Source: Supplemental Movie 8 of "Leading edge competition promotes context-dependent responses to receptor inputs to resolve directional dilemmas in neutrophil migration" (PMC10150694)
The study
The authors film HL60 neutrophil-like cells in microfluidic channels (6 µm wide, 3 µm high) along an fMLF chemoattractant gradient. Symmetric oval obstacles split the channel into two branches, so a cell's front divides in two. They use light to activate a receptor locally and follow signalling.

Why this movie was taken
It is an example of the "early stimulation" reversal assay (labelled "early reversal"). The cell expresses parapinopsin, a light-activated Gi-coupled receptor, and a red/far-red FRET sensor for Cdc42. It migrates undisturbed until software detects a big retraction (over 7.2 µm²) of one front; that front then receives 5 pulses of 407 nm light, marked by magenta circles. Left panel: raw sensor fluorescence (grayscale). Right panel: Cdc42 activity as FRET ratio, blue low to yellow high (0.94–1.12). Channel walls and obstacle are not visible in the frames shown. One image every 3 s; printed clock 0 to 120 s. Scale bar 25 µm.

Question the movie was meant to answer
How do the cell's movement and Cdc42 activity behave before, during and after a brief receptor stimulation at the retracting front?

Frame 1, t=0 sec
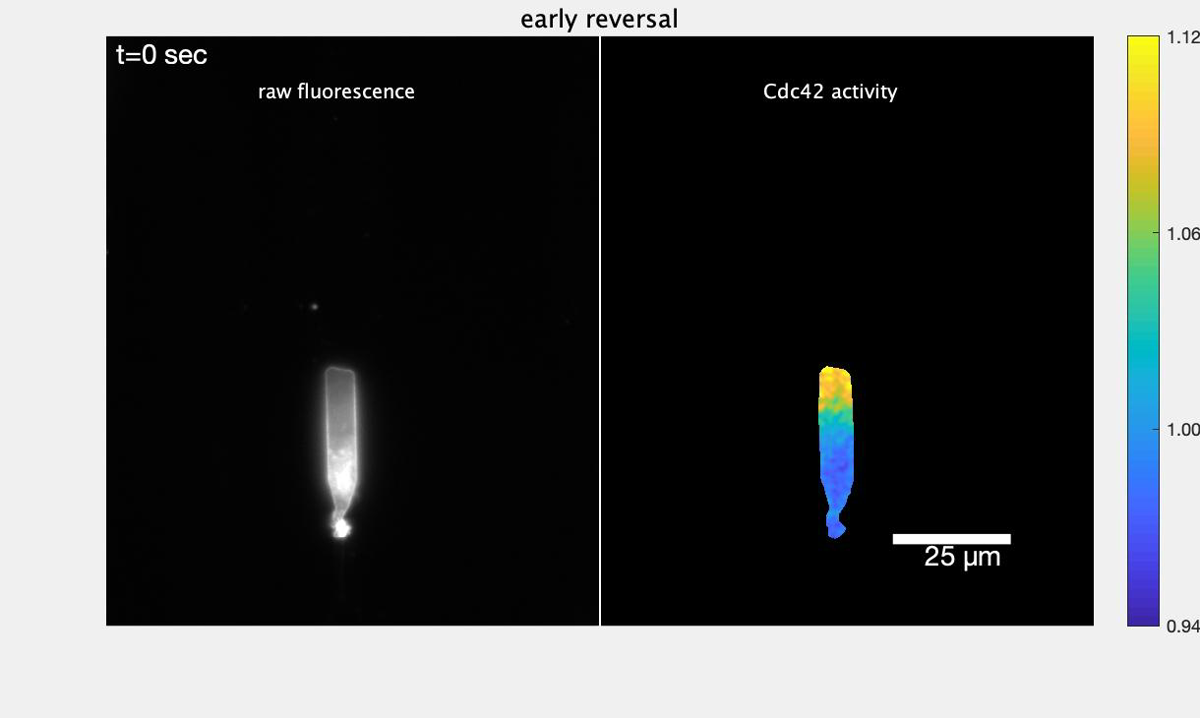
This neutrophil-like HL60 cell is a single polarized motor, with one protrusive front and one contractile rear squeezed into a channel that leaves it only one axis to move along. In such cells, fMLF receptors signal through Gi to Cdc42 and Rac, which drive actin assembly at the front, while RhoA and myosin II contract the rear and pull it along. Each end tends to suppress the other's program, so polarity maintains itself. The obstacle ahead should split the front into two that compete until one retracts. The experiment asks whether a brief pulse of Gi signalling through parapinopsin, given to the losing front just as it starts retracting, can restore its Cdc42 activity and protrusion.

For now the cell is unstimulated and has one undivided front. Cdc42 activity is highest in the blunt leading end, which fills the channel width, and falls steeply within about the first third of the roughly 35 µm body, staying low back to the rear. The rear narrows to a thin neck and terminal knob, as expected of a contracting uropod. Sensor is brightest there, yet its FRET ratio is low, so brightness reflects sensor amount or cell thickness, probably with folded membrane, and not Cdc42 activation.

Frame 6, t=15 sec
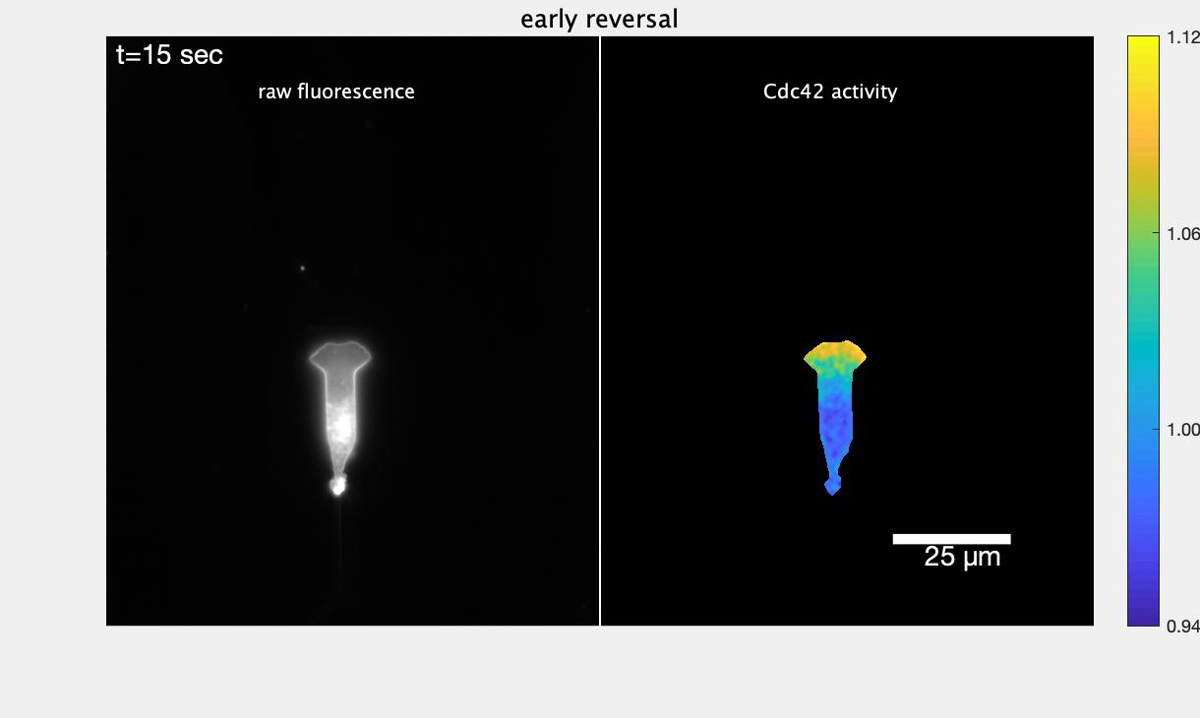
The cell has reached the widening before the obstacle, and its single front is spreading sideways into both branch entrances, still without light stimulation. From about 6 s the leading end flares, reaching roughly 13 µm across, about twice the channel-confined body. By 15 s its leading edge has flattened and dips slightly in the middle, probably because the unseen obstacle blocks the centre while actin assembly keeps pushing both flanks outward.

The rear has advanced about 9 µm but the leading edge only about 6 µm, so the cell shortens as its body feeds into the wider front. This fits continued actomyosin contraction at the rear, though myosin is not imaged.

High Cdc42 activity shrinks from a deep cap to a shallow band along the broadened edge, with a slightly lower peak, and extends into both corners. Activity thus stays with the protruding membrane. The two sides look nearly equal, so neither nascent front is clearly winning yet.

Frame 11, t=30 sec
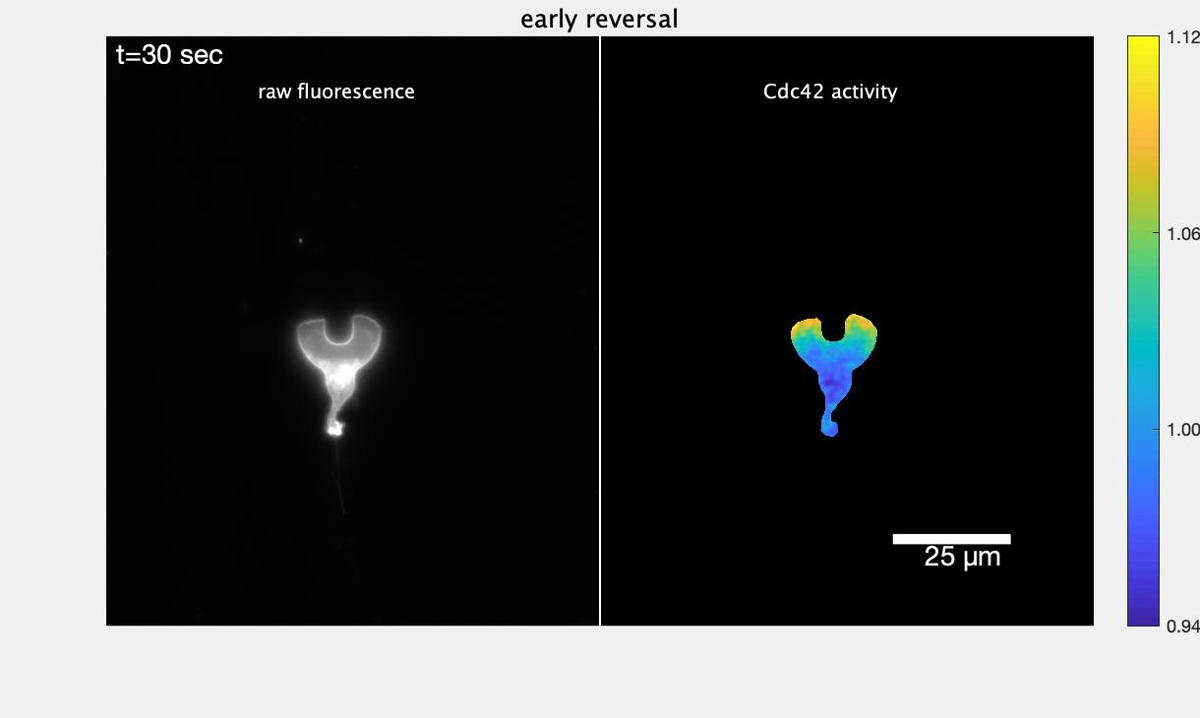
The cell has now split its front in two: each arm pushes into its own branch, and the single Cdc42 zone has divided with them. The membrane between the arms stays where the leading edge stood at 15 s while both flanks advance about 5 µm past it, leaving a rounded notch moulded against the unseen obstacle. Cdc42 activity falls along the base of this notch and persists at the two tips. Blocked membrane thus loses the front signal, probably because the feedback between Cdc42 and actin assembly lasts only where the edge can advance.

The arm on the viewer's right takes a small early lead. From 18 to 27 s it is ahead by up to about 1 µm with slightly higher tip activity, but by 30 s the two tips have equal Cdc42 activity and the lead has not grown. The bias is real but slight, and the competition is still open. Neither arm has retracted or been stimulated.

The rear advances about 12 µm, faster than before, shortening the cell to roughly 26 µm as its contents fill the arms. It trails a thin thread, probably a membrane tether still stuck to the channel.

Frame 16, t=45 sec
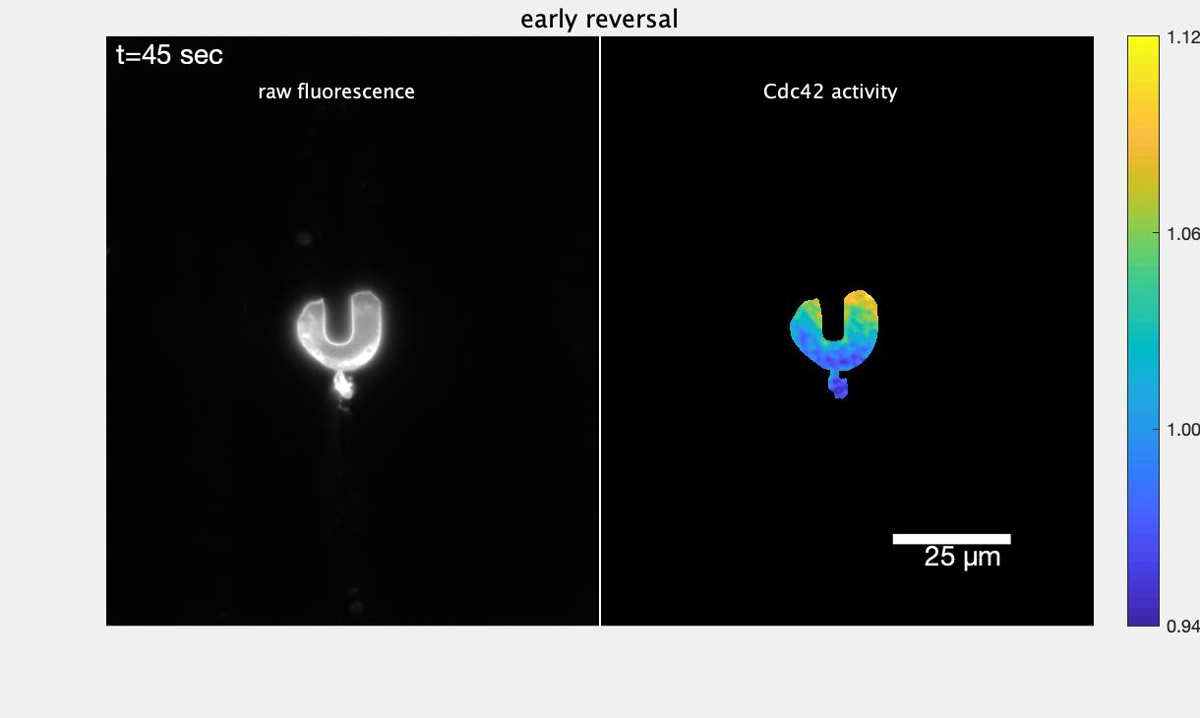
The tie has broken: the arm on the viewer's right is becoming the dominant front while the left arm loses Cdc42 activity and stalls. Both tips advance at similar rates until about 36 s. The right tip then continues steadily, with high Cdc42 activity across its blunt end. The left tip's activity dips by 39 s while the tip is still advancing; from 42 s it slows, and by 45 s it has narrowed to a wedge along the obstacle and trails by about 2 µm. Signal therefore seems to weaken one frame before speed, but a single 3 s step in one cell cannot establish which drives the other. The left arm is not clearly retracting as a whole, and no stimulation marker has appeared.

The rear advances about 7 µm by 39 s, then slows sharply, once the body has drained into the arms and only a neck and knob remain behind. The arms now probably compete for a limited supply of cytoplasm, membrane or polarity factors, or through membrane tension, so one arm's further growth tends to come at the other's expense.

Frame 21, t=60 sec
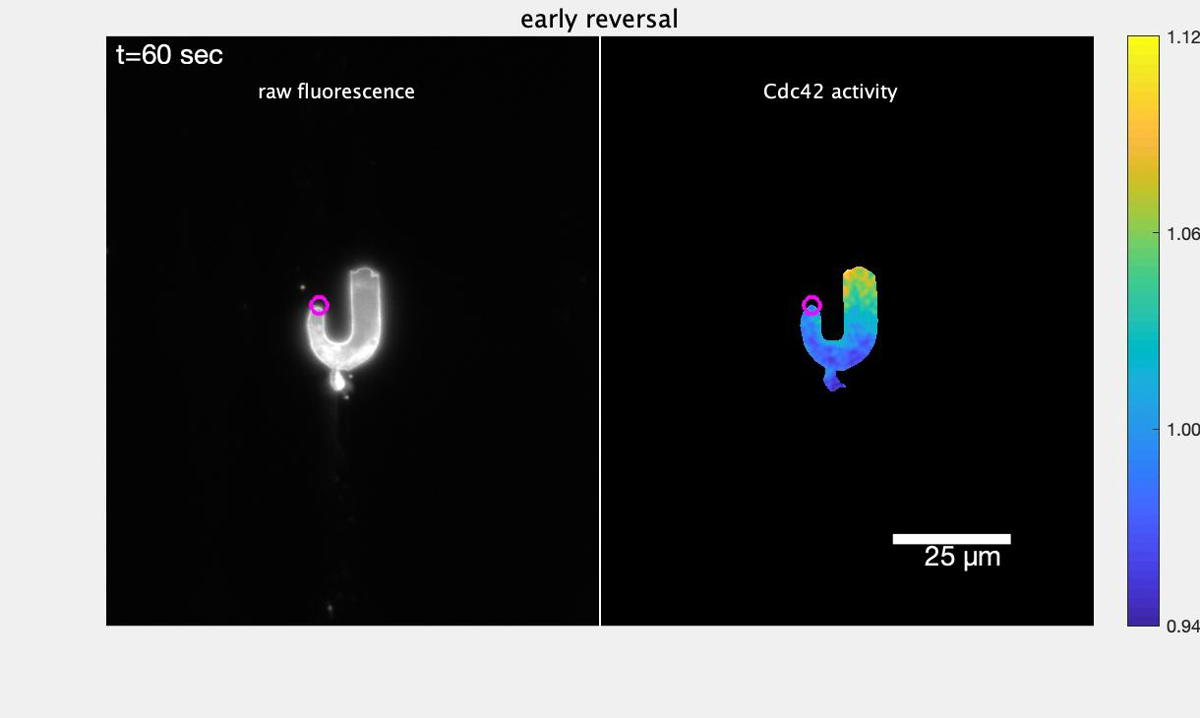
The left arm has lost the competition and started to retract, and the first three light pulses, at 54, 57 and 60 s, have not yet reversed it. A slight rise in its Cdc42 activity at 48 s is matched across the whole cell, so it is not a recovery of this front. Its tip activity then drops clearly from 51 s, before any light, and by 60 s has fallen to about the cell's average. The arm thins before it shortens: its outer flank pulls inward from 51 s, while the tip holds its place until 57 s and has drawn back only about 1.5 µm by 60 s. Its contents are probably draining through the bend into the winner. With low activity and bright sensor, this arm is coming to resemble a second rear, probably with RhoA and myosin II contracting it; in the authors' actin and myosin movie of another, unstimulated cell, myosin gathers along the flank of the losing arm as it collapses.

The right arm advances about 5 µm, keeping high Cdc42 activity at its tip, while the original rear moves only 1–2 µm. Total projected area stays near 205 µm², so the area gained on the winning side roughly matches that lost from the other, and the shrinking arm supplies most of the winner's growth.

In suspended or spread neutrophil-like cells, Cdc42 answers a pulse through this receptor within about 10 s (PMC8595684). Six seconds after the first pulse, Gi signalling may still be building, or retraction may be resisting it; these frames cannot distinguish them.

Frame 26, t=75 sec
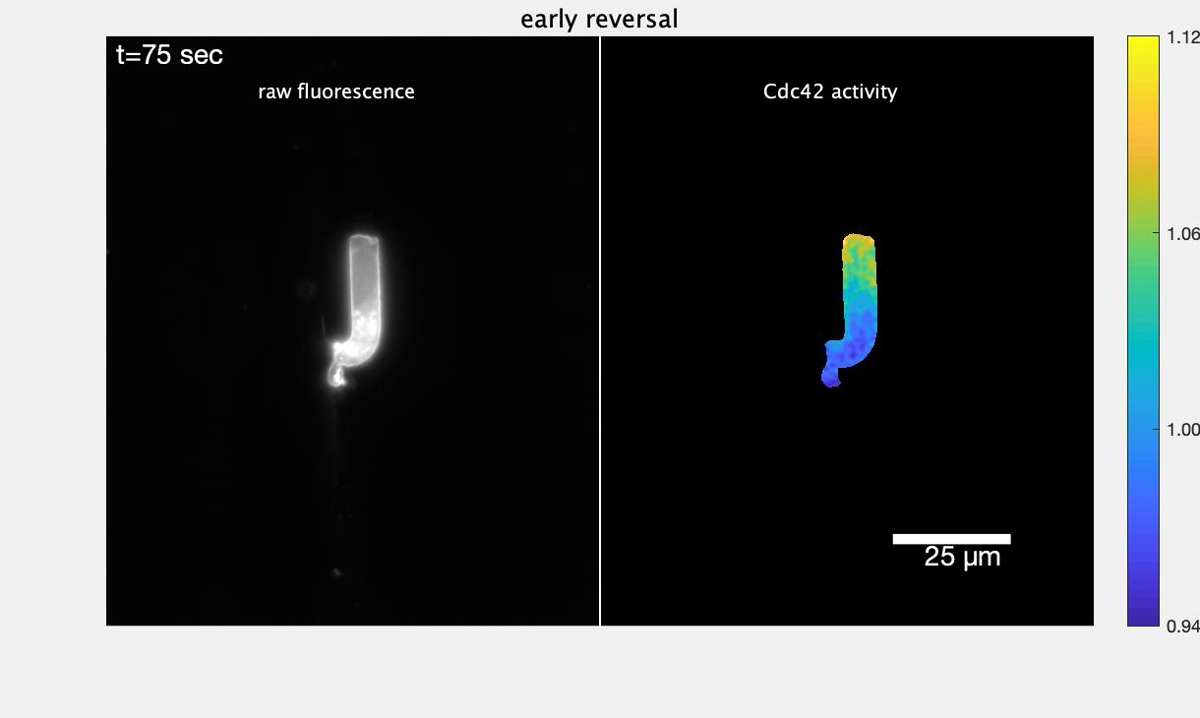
The losing arm keeps collapsing despite all five light pulses, and the cell becomes a single-fronted motor again in the right branch. The fourth and fifth pulses arrive at 63 and 66 s, yet the arm's tip pulls back about 7 µm by 69 s, more than half of it between 63 and 66 s, then slows as only a stub beside the rear remains. Cdc42 activity there falls to near cell-body level, with no sustained rise 21 s after the first pulse, so Gi input has not rebuilt a front. The stub and original rear are merging into one low-Cdc42, sensor-rich trailing end, with a thin fibre left along the abandoned branch, probably a retraction fibre.

The winner advances about 7 µm while the rear moves only about 1 µm, strengthening the view that the lost arm's contents feed it. Its Cdc42 remains high at the tip. Established contraction and the dominant front's inhibition may override the receptor input; in straight channels, the rear of strongly polarized HL60 cells is refractory to this receptor even at the level of Cdc42, through RhoA and myosin II (PMC8595366). The light spot straddles the tip's edge, but in the authors' late-stimulation movie a spot placed the same way, on an arm that had already retracted, raised Cdc42 within about 6–9 s. Edge placement alone is therefore an unlikely reason for failure, except perhaps for the last pulse, when the tip was moving fastest. Low receptor level in this cell remains possible.

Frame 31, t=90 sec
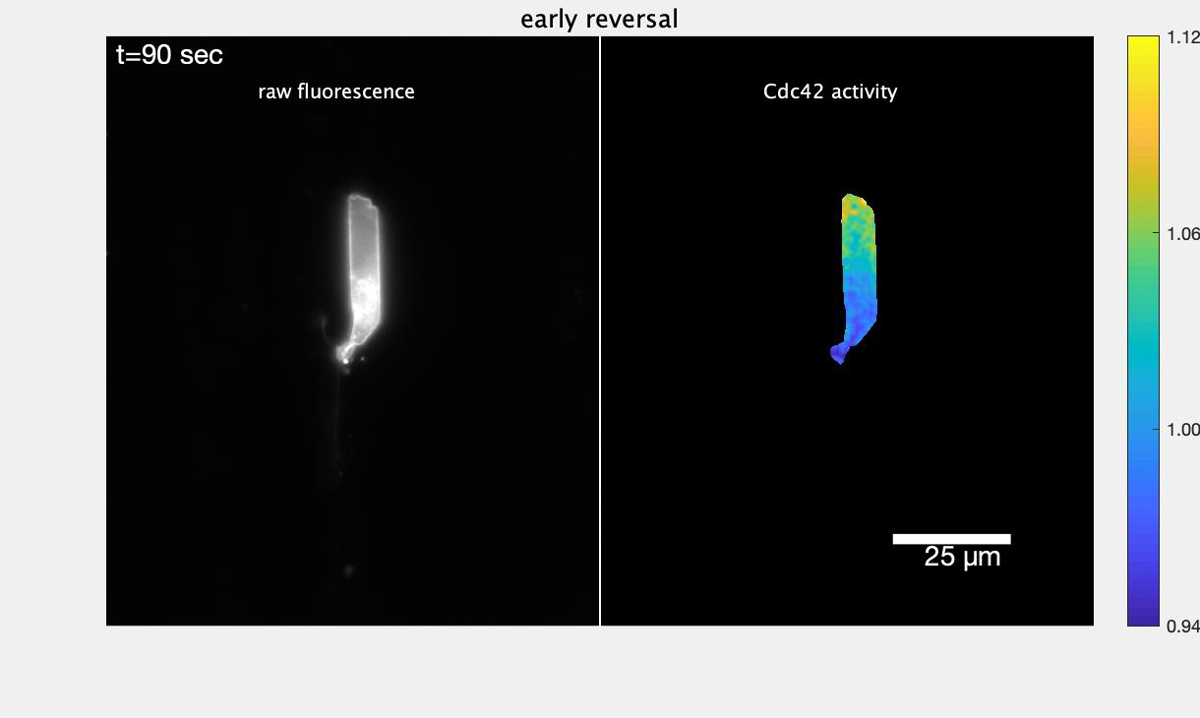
The cell has finished resolving its split and is again a polarized motor with one front and one rear, now in the right branch. The last of the losing arm is absorbed by about 84 s, leaving only a thin fibre behind, and shows no renewed Cdc42 activity or protrusion by 24 s after the final pulse. This cell therefore did not reverse.

The front advances steadily, about 8 µm in 15 s. The rear moves about 5 µm: it creeps forward at roughly 0.25 µm/s while the stub is still shrinking, then about doubles its speed after 84 s, once the stub is gone. Its pull therefore returns before the arm is fully absorbed, and strengthens when there is no longer a second arm to drag around the bend. The body straightens and lengthens to about 36 µm, close to its pre-split length, with a sensor-rich, low-Cdc42 knob re-formed at the rear.

Cdc42 remains highest at the front, but its depth and position fluctuate and its peak is slightly lower by 90 s. From 81 s the edge slants, the obstacle side leading. The body's sides stay straight, so the branch is not bending here; uneven protrusion across the edge is the likelier reason.

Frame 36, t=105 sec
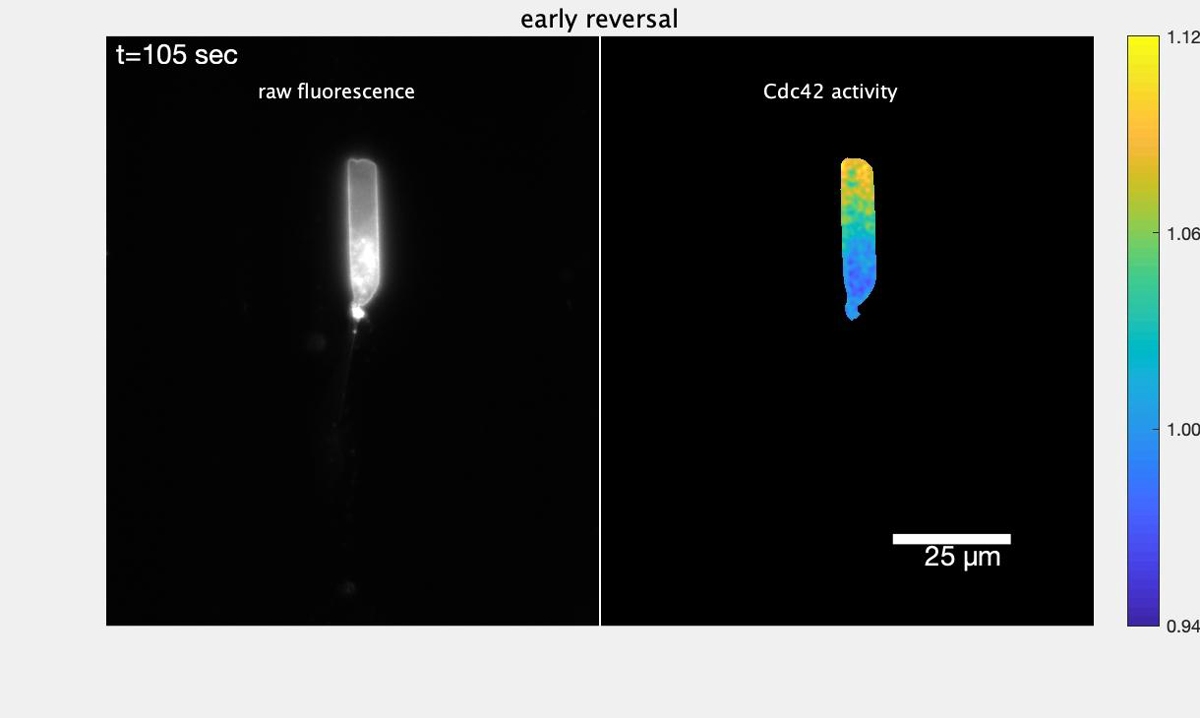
The cell is migrating persistently as a single-fronted motor, with front and rear moving together again. The front advances about 8 µm and the rear about 9 µm, at roughly 0.5 µm/s, so the body stays near 35 µm long. The rear knob swings into line behind the body, trailing a thin tether. The fibre from the lost arm stays hooked around the base of the obstacle until 99 s, stretched between the knob and the abandoned branch, and is gone by 102 s. It has probably detached or been reeled in, which breaks the last link to that branch. No second front appears by 39 s after the last pulse.

Cdc42 activity strengthens at the leading end. At 90–93 s it peaks in the leading corner. By 96 s it spans the edge, and the lagging side has caught up, squaring off the front, as expected if the slant came from a local fluctuation in protrusion. The active zone then shrinks at 99 s, deepens to about the front third at 102 s and eases slightly. Tip activity is no higher than when this front still had a competitor, so it has recovered from its dip at 90 s rather than gained from winning.

The knob's ratio rises to body level without protrusion; in so small and bright a region, this is probably not a new front signal.

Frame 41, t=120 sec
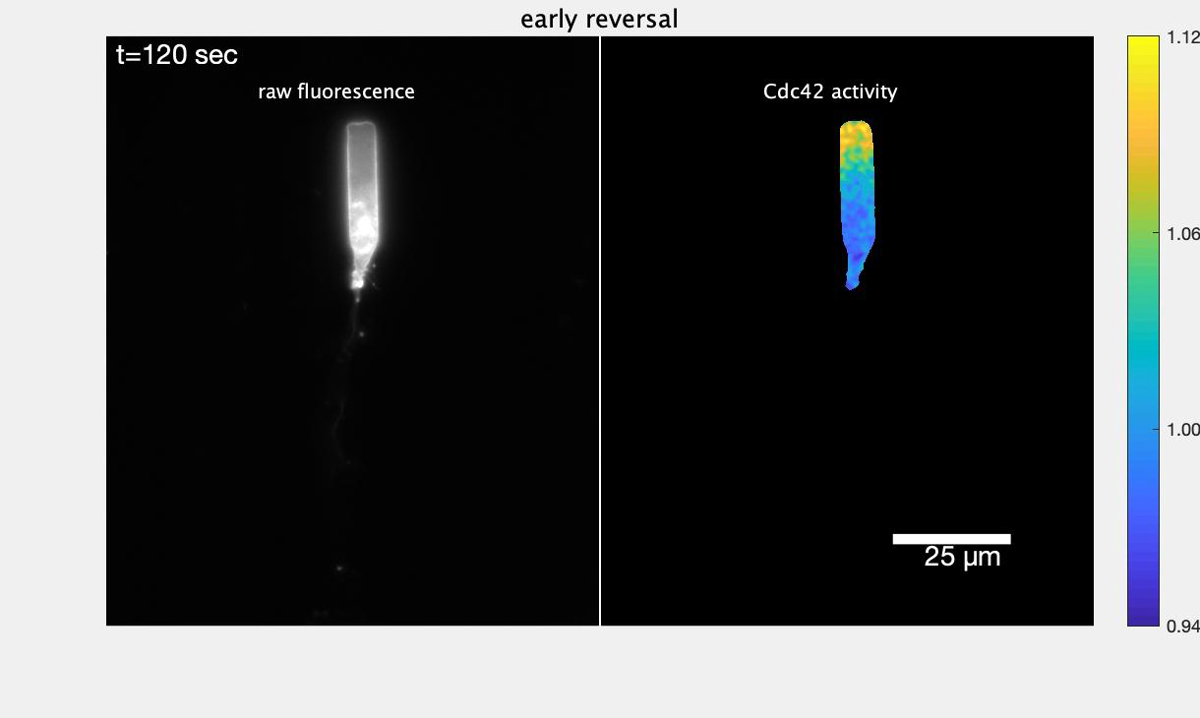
The cell keeps migrating as a stable single-fronted motor, and no second front forms up to 54 s after the last pulse. Its front advances about 8 µm and its rear about 6 µm, with little change in length. From about 114 s the rounded back of the body tapers into a longer neck, probably as rear contraction squeezes cytoplasm forward while adhesion holds the tail. The trailing tether is beaded and, by 120 s, kinked rather than straight, suggesting it has lost tension.

Cdc42 activity stays high at the leading edge, while its zone fluctuates in depth and ends at about the front quarter. The front keeps its pace throughout, so speed hardly follows zone depth. The knob's ratio drifts down slightly together with the body's, supporting no new front there.

Brief Gi input thus failed to rescue this losing front. Without an unstimulated comparison or receptor readout, these frames cannot separate resistance to signalling from weak activation or from a stimulus that simply ended too soon. In straight channels, 12 pulses reversed about 6% of HL60 cells while persistent pulsing reversed 47% (PMC8595366), so duration matters.

